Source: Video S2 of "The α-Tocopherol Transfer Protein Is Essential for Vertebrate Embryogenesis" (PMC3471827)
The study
The authors ask whether the α-tocopherol (vitamin E) transfer protein, TTP, is needed in early zebrafish embryos. They measure and map its mRNA, and inject antisense morpholinos against it at the 1–2 cell stage.

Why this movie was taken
It is the injection control for a companion movie of a TTP-knockdown embryo. It shows one wild-type (Tropical 5D) embryo injected with a standard control morpholino (label "CTR MO"), in a well of a 384-well plate. The image is greyscale, apparently transmitted light, with no fluorescent marker described; single panel. The printed label gives the span, 4–17 hours post fertilization (hpf), but there is no running clock. Images were taken every 10 min; the file has many more frames than that implies, so repeated frames are likely. An arrow added by the authors points to the beginning eye. No scale bar is given.

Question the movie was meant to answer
How does an embryo injected with control morpholino develop over this period, in its overall shape, head, eye, trunk and tail?

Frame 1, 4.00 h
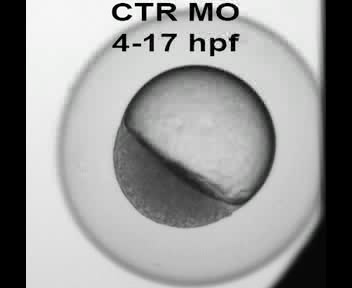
This is a zebrafish embryo at the late blastula stage, still inside its chorion, with a cap of cells sitting on one large yolk cell. The cap, or blastoderm, is darker and finely granular because its many small cells scatter light, whereas the yolk is smoother and more translucent. From other work, the blastoderm consists of deep cells that will build the embryo, covered by a thin epithelial enveloping layer. Beneath it lies the yolk syncytial layer, a nucleated rim of yolk cytoplasm that helps pull the cap over the yolk during epiboly and passes nutrients to the embryo. These layers cannot be resolved here.

The yolk also holds maternal lipids, including vitamin E, which TTP probably helps deliver to developing tissues. The control morpholino should leave TTP intact, so this embryo shows whether injection and imaging alone disturb development, and gives the baseline for the knockdown.

The blastoderm now meets the yolk along a nearly flat boundary, and together they form an almost smooth ball. This fits sphere stage, about 4 hpf, just before the yolk normally domes up into the cap. The blastoderm covers well under half of the surface, and no embryonic axis, head or eye exists yet. Both compartments look intact.

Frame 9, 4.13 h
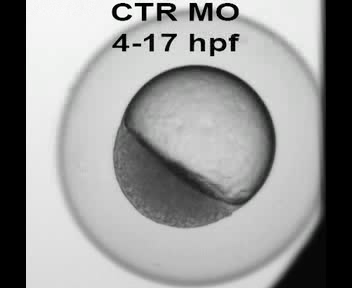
The embryo is still at sphere stage: the blastoderm margin has not advanced over the yolk, the boundary between them remains nearly flat, and the yolk has not begun to dome into the cap. Eight minutes is shorter than the 10 min between acquisitions, so these frames may repeat a single exposure, and the lack of change cannot show that the cells were at rest.

In other zebrafish embryos at this age, deep cells are still dividing and become more motile as doming approaches. Doming involves deep cells intercalating toward the surface while the enveloping layer spreads, allowing the yolk to bulge upward. None of that is visible yet. The blastoderm and yolk both stay intact, with no sign of cell loss or yolk leakage, so the starting baseline for this control stands.

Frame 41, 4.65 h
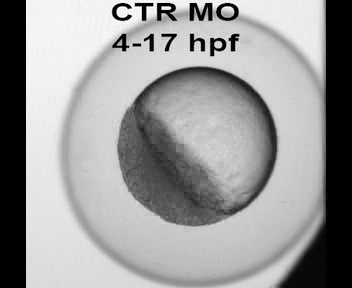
The embryo is probably leaving sphere stage and starting to dome, the first step of epiboly. The sharp, nearly flat boundary between blastoderm and yolk has broadened step by step into a grey band. The band's inner edge bows into the cell cap, as expected if the yolk is pushing up beneath it. Its outer edge lies farther over the yolk, where a thinning blastoderm margin may overlap the dome in this side view.

The whole embryo has also tilted: the cap's contact with the yolk shifted toward the vegetal pole on one flank and away from it on the other. Seeing the margin obliquely could therefore widen the band too, so I would not measure epiboly from it yet. Image blocking in the latest frame hides individual cells.

Underneath, radial intercalation of deep cells and spreading of the enveloping layer probably drive the change. The timing matches dome stage in other zebrafish, about 4.3 hpf, so this control appears on schedule, with its yolk intact.

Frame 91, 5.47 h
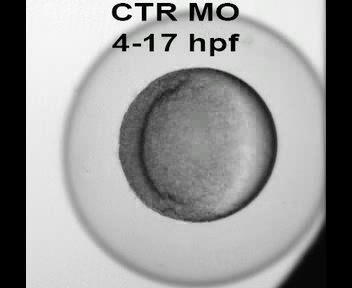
The embryo has domed and carried epiboly to roughly half coverage of the yolk. The rounded yolk surface now bulges into the blastoderm, which has thinned to about half its earlier depth at the animal pole, while a granular cell layer spreads over the near side of the yolk. This confirms that the broadening band at 4.65 h was at least partly doming and margin advance. The change proceeded at a similar rate through every new exposure, with no pause.

The embryo also rolled in its chorion, probably turning the animal pole partly toward us, so the near margin looks farther advanced than it is; where the margin meets the outline, it lies near the equator. The overall diameter hardly changed, so cells are being rearranged rather than the embryo growing. Radial intercalation of deep cells, with enveloping-layer spreading and increasing pull from the yolk syncytial layer, probably drives this.

In other zebrafish, 50% epiboly comes at about 5.3 hpf, so this control remains on schedule. No germ ring or shield is discernible yet.

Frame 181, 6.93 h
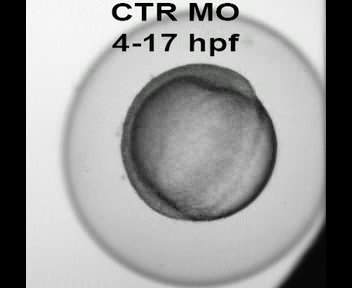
The embryo has begun gastrulating and now shows a dorsal side. One stretch of the blastoderm margin has thickened into a prominent lip that presses into the yolk, which I read as the embryonic shield, the fish organizer. The margin kept moving steadily over the yolk from the start of the interval, and by 5.95 h it had become thicker and more sharply defined, consistent with a germ ring; one side then bulged progressively, while the opposite margin stayed thinner. Rolling probably helped bring the shield into profile, but the continued bulging suggests real thickening.

Underneath, mesendoderm precursors are probably internalizing at the margin and converging dorsally, while epiboly continues: the blastoderm over the animal pole has thinned to about half its earlier depth, and the margin in profile lies somewhat beyond the equator. In other zebrafish, Nodal and maternal β-catenin signalling specify this organizer, which patterns the future axis. Shield formation at about 6 h is normal timing, so this control is still on schedule.

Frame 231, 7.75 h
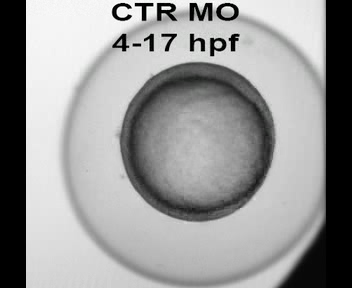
The embryo is continuing gastrulation, and the blastoderm is enclosing more of the yolk. Both margins advanced along the profile, steadily narrowing the arc of bare yolk until about 7.6 h. A rim of cells then appeared around the whole outline by 7.75 h. That last step is too fast for epiboly alone, so the embryo probably also rolled, turning the remaining bare yolk toward or away from us. I would not read it as finished epiboly, which in other zebrafish comes near 10 h; about 75% is usual at 8 h.

The abrupt shield lip smoothed into a long thickening that remains deeper than the opposite rim. This fits dorsal convergence and extension, with internalized mesendoderm migrating toward the animal pole, though the changing view could flatten the lip too. Yolk syncytial microtubules and a contractile actomyosin ring probably help pull the margin.

The yolk remains intact and overall size is nearly unchanged, so this control shows no evident gastrulation defect. No head or eye is visible yet.

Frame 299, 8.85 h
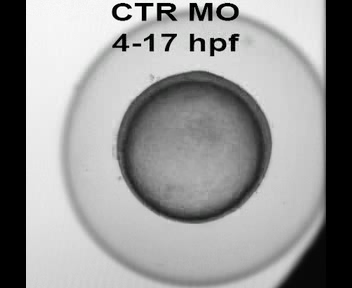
The embryo is in late gastrulation, and its cells are probably gathering toward the dorsal side. The cell rim evened out around the yolk by about 8.1 h, then thinned, most strongly opposite the deep region. From about 8.7 h that deep region narrowed into a low peak, clearest at 8.85 h. This fits lateral cells converging on the dorsal midline and depleting the ventral side, with the peak perhaps being the forming axis seen in cross-section. Rolling could also bring a thicker region into profile, so this is tentative.

With cells around the whole outline, the margin is no longer in profile and epiboly cannot be measured; about 90% is usual at 9 h. A diffuse dark patch over the yolk may be cells on the near or far face, but I cannot identify it.

In other zebrafish, non-canonical Wnt signalling through planar polarity proteins helps polarize converging cells. The yolk stays intact, and no head or eye has formed.

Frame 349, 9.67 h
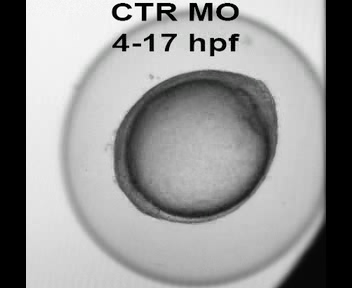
The embryo is finishing gastrulation with a body axis now laid out along the yolk. It rolled again, slowly at first and then clearly between 9.26 and 9.54 h, bringing that axis into profile: the low peak gave way to a long thick band along one side. The band ends in a bulky mass that indents the yolk, probably the forming tail bud, since it lies on the side where the thick dorsal lip of the margin was. The smaller swelling at the other end, over the former animal-pole side, is probably the head rudiment with prechordal mesoderm beneath it. The opposite, ventral side stays thin.

The dark patch I could not identify at 8.85 h moved to the edge and merged with the large mass, so it was probably tail-bud tissue near the closing blastopore, seen face-on. Much of the sudden bulging is therefore a change of view, built on earlier convergence and extension.

The outline is now oval, its long axis about 1.17 times the short one, as expected with axis elongation. In other zebrafish, bud stage comes at about 10 h, so this control remains on schedule. Yolk plug closure and an eye are not discernible.

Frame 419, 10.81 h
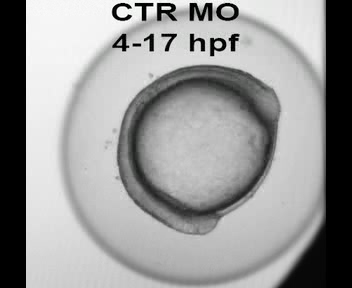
The embryo has passed from late gastrulation into axis extension, with a raised head and a compact tail bud at its two ends. The small anterior swelling seen at 9.67 h became a raised knob by about 10.04 h, then moved steadily around the yolk toward the ventral side, ending as a blunt head rudiment with a notch where it meets the thin ventral covering. Its front is probably prechordal mesoderm, the polster, under the anterior neural plate. The axis also thickened, and lengthwise bands became clearer in it from about 10.24 h, probably neural plate tissue condensing into a keel above axial mesoderm.

The tail bud became a more compact, blunt projection and overlaps the yolk less, from remodelling or a slight roll. Convergence and extension, with posterior progenitors maintained by Wnt and FGF signals in other zebrafish, probably drive the lengthening.

Segmentation is probably starting: a faint curved boundary crosses the trunk mesoderm by about 10.45 h, and by 10.78 h it seems to separate two small blocks. First somites usually form at about 10.3 h, so this control is on schedule. No eye is distinct yet.

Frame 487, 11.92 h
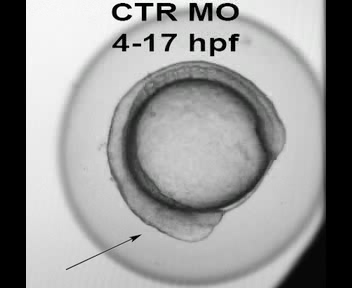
The embryo is now adding somites along its trunk. The paraxial mesoderm shows a row of block-like somites: two or three were clear by 11.36 h, and roughly five or six boundaries by 11.92 h, added in sequence away from the arrowed end. Because somites form from head to tail, this order and the authors' eye arrow confirm that the notched knob is the head and the bulky mass that indented the yolk is the tail bud.

The tail bud advanced around the yolk toward the head, more visibly after about 11.5 h, as the axis lengthened. The head and neck region deepened, probably as neural tissue thickens into the brain. The arrow marks the beginning eye, but I cannot resolve its outline.

In other zebrafish, a Notch-coordinated oscillator and retreating FGF/Wnt signals space somites about 30 min apart, giving six near 12 h. This control remains on schedule.

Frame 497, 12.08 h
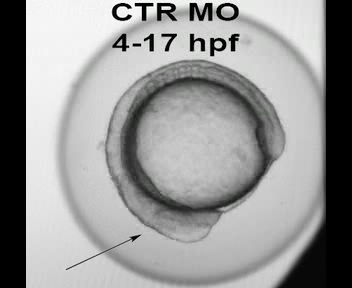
The embryo is still in early segmentation, with no new structure I can confirm. It looks unchanged until about 12.05 h. By 12.08 h the head tip and tail bud have both turned slightly in the same rotational direction around the yolk, with the gap between them nearly the same. That is a small roll of the whole embryo, not measurable axis extension.

The row of about five or six somite boundaries persists and is slightly easier to see, which could come from the roll or from maturing boundaries. With a new pair roughly every 30 min in other zebrafish, a single 10-min imaging step need not add one.

In other embryos of this age, optic vesicles are beginning to bulge from the forebrain. The head beside the arrow shows faint internal bands, but I still cannot resolve an eye outline. The yolk remains intact, and this control remains on schedule.

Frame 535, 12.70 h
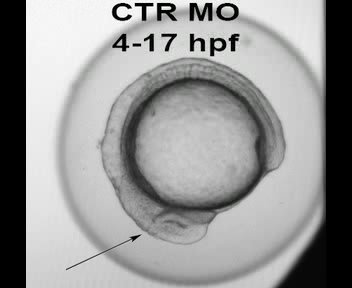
The forebrain is now shaping an eye, the first time I can resolve the structure the authors' arrow indicates. A curved crease appeared in the head by about 12.29 h and sharpened, and by 12.60 h an arched border above it outlined an elongated optic primordium. The crease is probably the slit between the two layers of the flattened optic vesicle. In other zebrafish, Rx3-dependent eye-field cells move outward and polarize into these layers. A slight roll could have sharpened the view, but the progressive definition suggests real shaping.

The neural tissue behind the head thickened outward while the yolk edge barely moved, consistent with neural keel growth and condensation. The tail bud and head tip both turned the same way around the yolk, but the tail bud moved farther, narrowing the gap: a small roll plus modest axis extension. Somite boundaries persist, though I cannot count additions reliably. Eye timing in this control looks normal.

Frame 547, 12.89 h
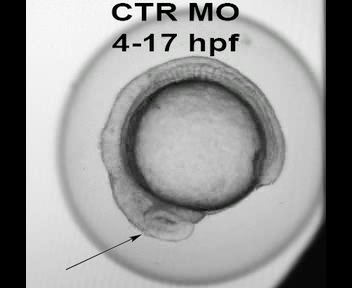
The embryo is continuing to shape its eye while the tail bud inches closer to the head. The optic primordium's posterior border sharpened beside the arrow, so its outline now reads as an almost complete oval around the central slit. This strengthens the optic vesicle reading at 12.70 h, with neuroepithelial cells probably still organizing into two layers, though a changing viewing angle could also help.

Head and tail bud turned the same way around the yolk by similar amounts. The turn shows as steps near 12.73 and 12.89 h, but that is the spacing of the exposures, so the motion may be smooth. Most of it is a roll; the slightly narrower gap leaves room for only a little axis extension. The indentation under the tail bud travelled with it and has gained a dark border, so it belongs to the embryo rather than the yolk. Kupffer's vesicle forms near there in other zebrafish, but I see no clear lumen.

Mid-trunk somite boundaries look crisper, without a countable addition. This control remains on schedule.

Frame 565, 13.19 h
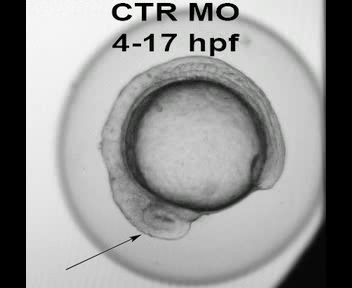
The tail bud is probably forming Kupffer's vesicle, the fluid-filled sac that sets left-right asymmetry in zebrafish. The indentation where the bud's underside meets the yolk gained a continuous dark border by about 12.94 h. By 13.19 h it is a clearer lens-shaped body with a paler interior, which strengthens the possibility raised at 12.89 h, when I saw no lumen. A bulge of tail-bud tissue into the yolk, brought into profile by rolling, could look similar, and cilia cannot be resolved. In other embryos, dorsal forerunner cells form this epithelium, ion transport inflates it, and beating cilia drive directional flow.

The head tip and tail bud turned slightly the same way around the yolk with little change in the gap, so rolling dominates and axis extension is unmeasurable. The mid-trunk somite boundaries and the eye's outline look softer, probably from the changed angle; the optic slit persists. This control still shows no evident defect.

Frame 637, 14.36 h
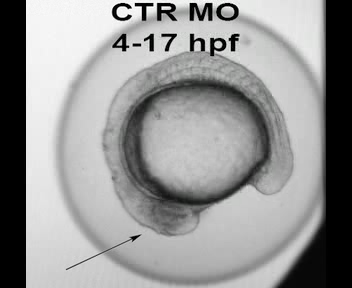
The tail bud is beginning to lift off the yolk, the first sign of a free tail. The bud changed little until about 13.6 h, then became longer and blunter, and by 14.36 h it projects as a rounded lobe with a notch beneath it. The yolk beside it straightened, so the whole yolk is less spherical. In other zebrafish, posterior progenitors keep feeding axis extension at this stage, and notochord vacuolation later helps straighten the body.

The lens-shaped body under the bud narrowed steadily and had left the yolk outline by 14.36 h. A small ring now sits at the base of the bud where the lens had been. This fits a Kupffer's vesicle that shrank as the bud lifted it off the yolk; in other zebrafish it collapses around the 14-somite stage (PMC12211557). A bud bulge that no longer presses on the yolk remains possible.

The trunk deepened dorsally and its somite boundaries now reach farther toward the tail, consistent with continued segmentation, though I cannot count them reliably. The head became denser and the eye's border blurred, probably through thickening tissue and a slight roll, but the dark optic slit can still be traced. This control remains on schedule.

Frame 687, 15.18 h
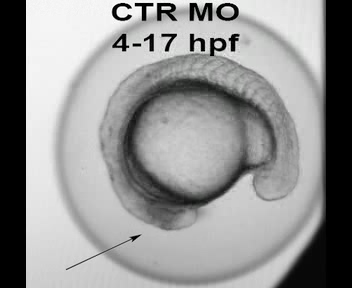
The embryo is beginning to form its yolk extension, as the posterior yolk narrows from a ball into a short tube beneath the trunk and tail. A faint inner contour appeared near the tail base by about 14.64 h, then deepened steadily. By 15.18 h a shaded fold separates the main yolk from a small posterior compartment, and the notch under the tail has deepened. Tissues around the yolk probably squeeze it as the axis lengthens and straightens; a roll may sharpen the fold but would not easily explain its progressive deepening. In other zebrafish the extension appears near 16 h, so timing is about normal.

The tail bud is rounder and freer. The small ring at its base was clearest near 14.5 h, faded after about 14.8 h and is barely traceable by 15.1 h. This suits a dwindling Kupffer's vesicle, though its fate is not resolved. Posterior somite boundaries became crisper and more curved, consistent with maturing blocks, helped by a slight roll. The head tipped toward the yolk and its eye border remains indistinct, probably for the same reason.

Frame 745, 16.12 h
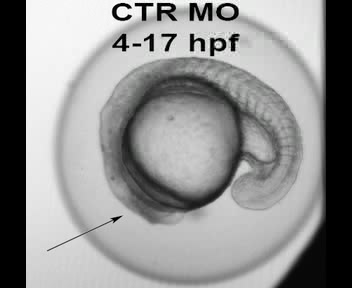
The embryo is lengthening a free tail and pinching off its yolk extension. The fold that was shaded at 15.18 h became a continuous dark crease by 15.34 h. The posterior yolk then narrowed into a wedge tapering toward the tail, while the main yolk became rounder. This supports the extension reading.

From about 15.5 h the tail grew steadily out of its base and curled ventrally toward the yolk, opening the notch beneath it. Somite boundaries now reach into the tail bend, which was nearly featureless before, so segmentation is following axis growth. Posterior progenitors probably supply this tissue, with the notochord probably stiffening it, although I cannot resolve individual cells.

The head projects less beyond the yolk, and a layered dark band widened between trunk and yolk. Both fit a roll about the long axis better than head shrinkage. The eye's outline stays unresolved, so I cannot judge its progress. Tail, somites and yolk remain on schedule in this control.

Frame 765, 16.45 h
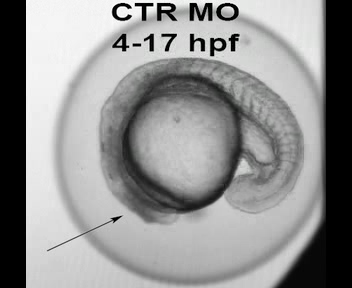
The embryo is still lengthening its tail, whose tip now reaches the yolk. The tail changed little until about 16.23 h, then advanced in steps at about 16.28 and 16.45 h. That spacing matches the 10-min acquisition, so the underlying growth may be smooth. The tip now meets or overlaps the yolk's outline, closing off the notch into a small gap. Posterior progenitors probably supply the added length, while the ventral curl lets it fit around the yolk.

Lengthwise lines have become clearer in the tail bend from about 16.28 h, probably boundaries between notochord, neural tube and paraxial mesoderm. Trunk somite boundaries are crisper and the yolk extension tapers slightly more, but I cannot count new somites.

A small spot on the yolk shifted across its face while the yolk's outline barely moved, and the head's tip shows slightly less. This supports a continuing roll, which may sharpen some boundaries. The eye remains unresolved, and this control still shows no evident defect.

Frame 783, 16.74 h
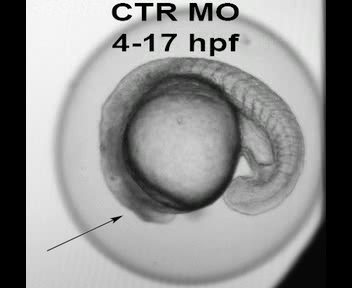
The embryo is refining its existing body plan, with its trunk somites becoming more clearly chevron-shaped. The mid-trunk boundaries, steep or gently curved at 16.45 h, now show bends across the trunk's depth, sharpening gradually from about 16.6 h. In other zebrafish, this shape depends partly on Hedgehog signals from the notochord and on differentiating muscle. A continuing roll, supported by further drift of the yolk spot and slightly less projection of the head, may also make the bends clearer.

The yolk extension gained a crisper, blunt posterior end by about 16.6 h, consistent with its separation from tail tissue, though again viewing angle could contribute. The tail tip moved only slightly farther along the yolk, so elongation is barely measurable, and I cannot count new somites.

The eye remains unresolved beside the arrow. The yolk is intact, and the trunk and tail still suit an embryo near 17 h, with no evident defect in this control.

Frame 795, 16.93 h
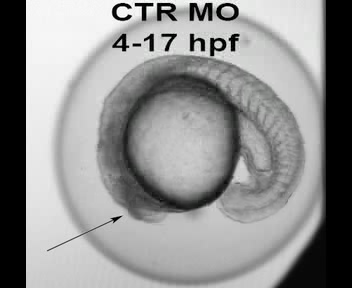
The embryo mostly turned as a whole inside its chorion, with little measurable new growth. It changed little until about 16.90 h, apart from a slight change in the yolk spot by 16.84 h. At 16.93 h the head tip, anterior somites, yolk extension and tail all shifted the same way around the yolk, and the spot moved with them. The head-to-tail gap did not narrow, so the tail's farther position is mainly rotation. The doubled contour between head and yolk also simplified, suggesting a small tilt as well. Muscle twitching could in principle move an embryo, and in other zebrafish it begins at about 17 h, but no bending is visible here.

Chevron somites, a blunt-ended yolk extension and a curled free tail all persist, while image blocking softens fine boundaries. The head forms a rounded lobe beside the arrow, but the eye's outline remains unresolved, so lens formation cannot be judged. Near 17 h, this control has completed gastrulation and built head, trunk and tail on a roughly normal schedule, with its yolk intact.

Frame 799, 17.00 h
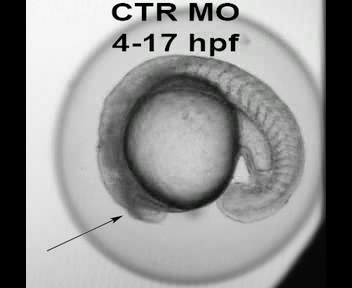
The embryo shows no measurable growth or movement over these last four minutes. The head, yolk spot, yolk extension and tail tip all hold their places. The interval is shorter than the 10-min sampling, so this is probably one exposure shown again, and it cannot show that the embryo was at rest.

Somite boundaries and the layers between trunk and yolk look crisper only because image blocking has cleared. With clearer detail the yolk spot keeps its new place and the head–yolk contour stays simpler than at 16.74 h, so the small tilt and whole-body rotation at 16.93 h both stand.

This control ends with a continuous head-to-tail axis, chevron somites that probably reflect early muscle differentiation, a distinct yolk extension and a curled free tail. The optic primordium was resolved near 12.7 h, but its later shaping into a cup and lens cannot be followed here. Control injection and imaging therefore caused no evident gross defect, giving a fair baseline for the TTP knockdown, though from only one embryo.

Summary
A zebrafish embryo builds its body by rearranging blastoderm cells over a large yolk, which also supplies maternal lipids. Here the cap sat on a rounded yolk at 4 h (sphere), domed from about 4.65 h, and reached roughly half coverage by 5.47 h. A thickened margin, probably the shield, appeared by 6.93 h. By 7.75 h cells rimmed the whole outline, partly through rolling, so epiboly's end was not seen. Convergence and extension, inferred because single cells are unresolved, laid out an axis by 9.67 h, with a bulky tail bud at one end and a smaller head rudiment at the other; somite order and the authors' arrow later confirmed which was which.

A first faint somite boundary appeared by about 10.45 h, blocks were clear by 11.36 h, and an optic primordium by 12.70 h. The tail lifted free by 14.36 h, the yolk extension appeared between 14.64 and 15.18 h, and the tail tip reached the yolk by 16.45 h. Somites were chevron-shaped by 16.74 h. In other embryos, Nodal, Wnt, FGF and Notch signals pattern these steps.

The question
The control-injected embryo developed on a roughly normal schedule without an evident gross defect. The movie answers clearly for overall shape, trunk and tail: compare the cap on yolk at 4.00 h, the curved axis with somites at 12.08 h, the freed tail and early yolk extension at 15.18 h, and the chevron somites and ventrally curled tail at 17.00 h. It answers partly for the head, seen as a continuous lobe with little internal detail, and for the eye, clearest around 12.60–13.2 h with its slit traceable to about 14.7 h; cup and lens formation cannot be followed. One embryo shows that injection and imaging are compatible with development, but not that TTP is needed; that requires the companion movie and replicates.

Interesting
1. A lens-shaped body with a pale interior lay under the tail bud from about 12.94 h, narrowed, and by 14.36 h gave way to a small ring in the tail base that faded after about 14.8 h. It is probably Kupffer's vesicle, the left-right organizer: the knockdown companion has a clear round vesicle in the same place, and in other embryos the vesicle collapses near the 14-somite stage (PMC12211557). Tail-bud tissue bulging into the yolk is the alternative. Moderate confidence. Image sox17 reporters and cilia at higher magnification, then score heart and gut laterality.

2. The embryo turned repeatedly within its chorion, including before 9.67 h, well before muscle twitching usually starts. Shifting mass as cells and yolk rearrange could rebalance it; plate movement is an alternative. The rolling is fairly certain, its cause is not. Track chorion marks against embryo marks, with embedded or density-matched controls.

3. The yolk extension's first fold appeared near 14.64 h, somewhat before the usual 16 h. This could mean early squeezing by axial tissues, a temperature difference, or simply sensitive time-lapse detection. The fold is fairly certain, earliness is not. Count somites at its onset across temperature-controlled siblings, and image actomyosin and yolk shape together.

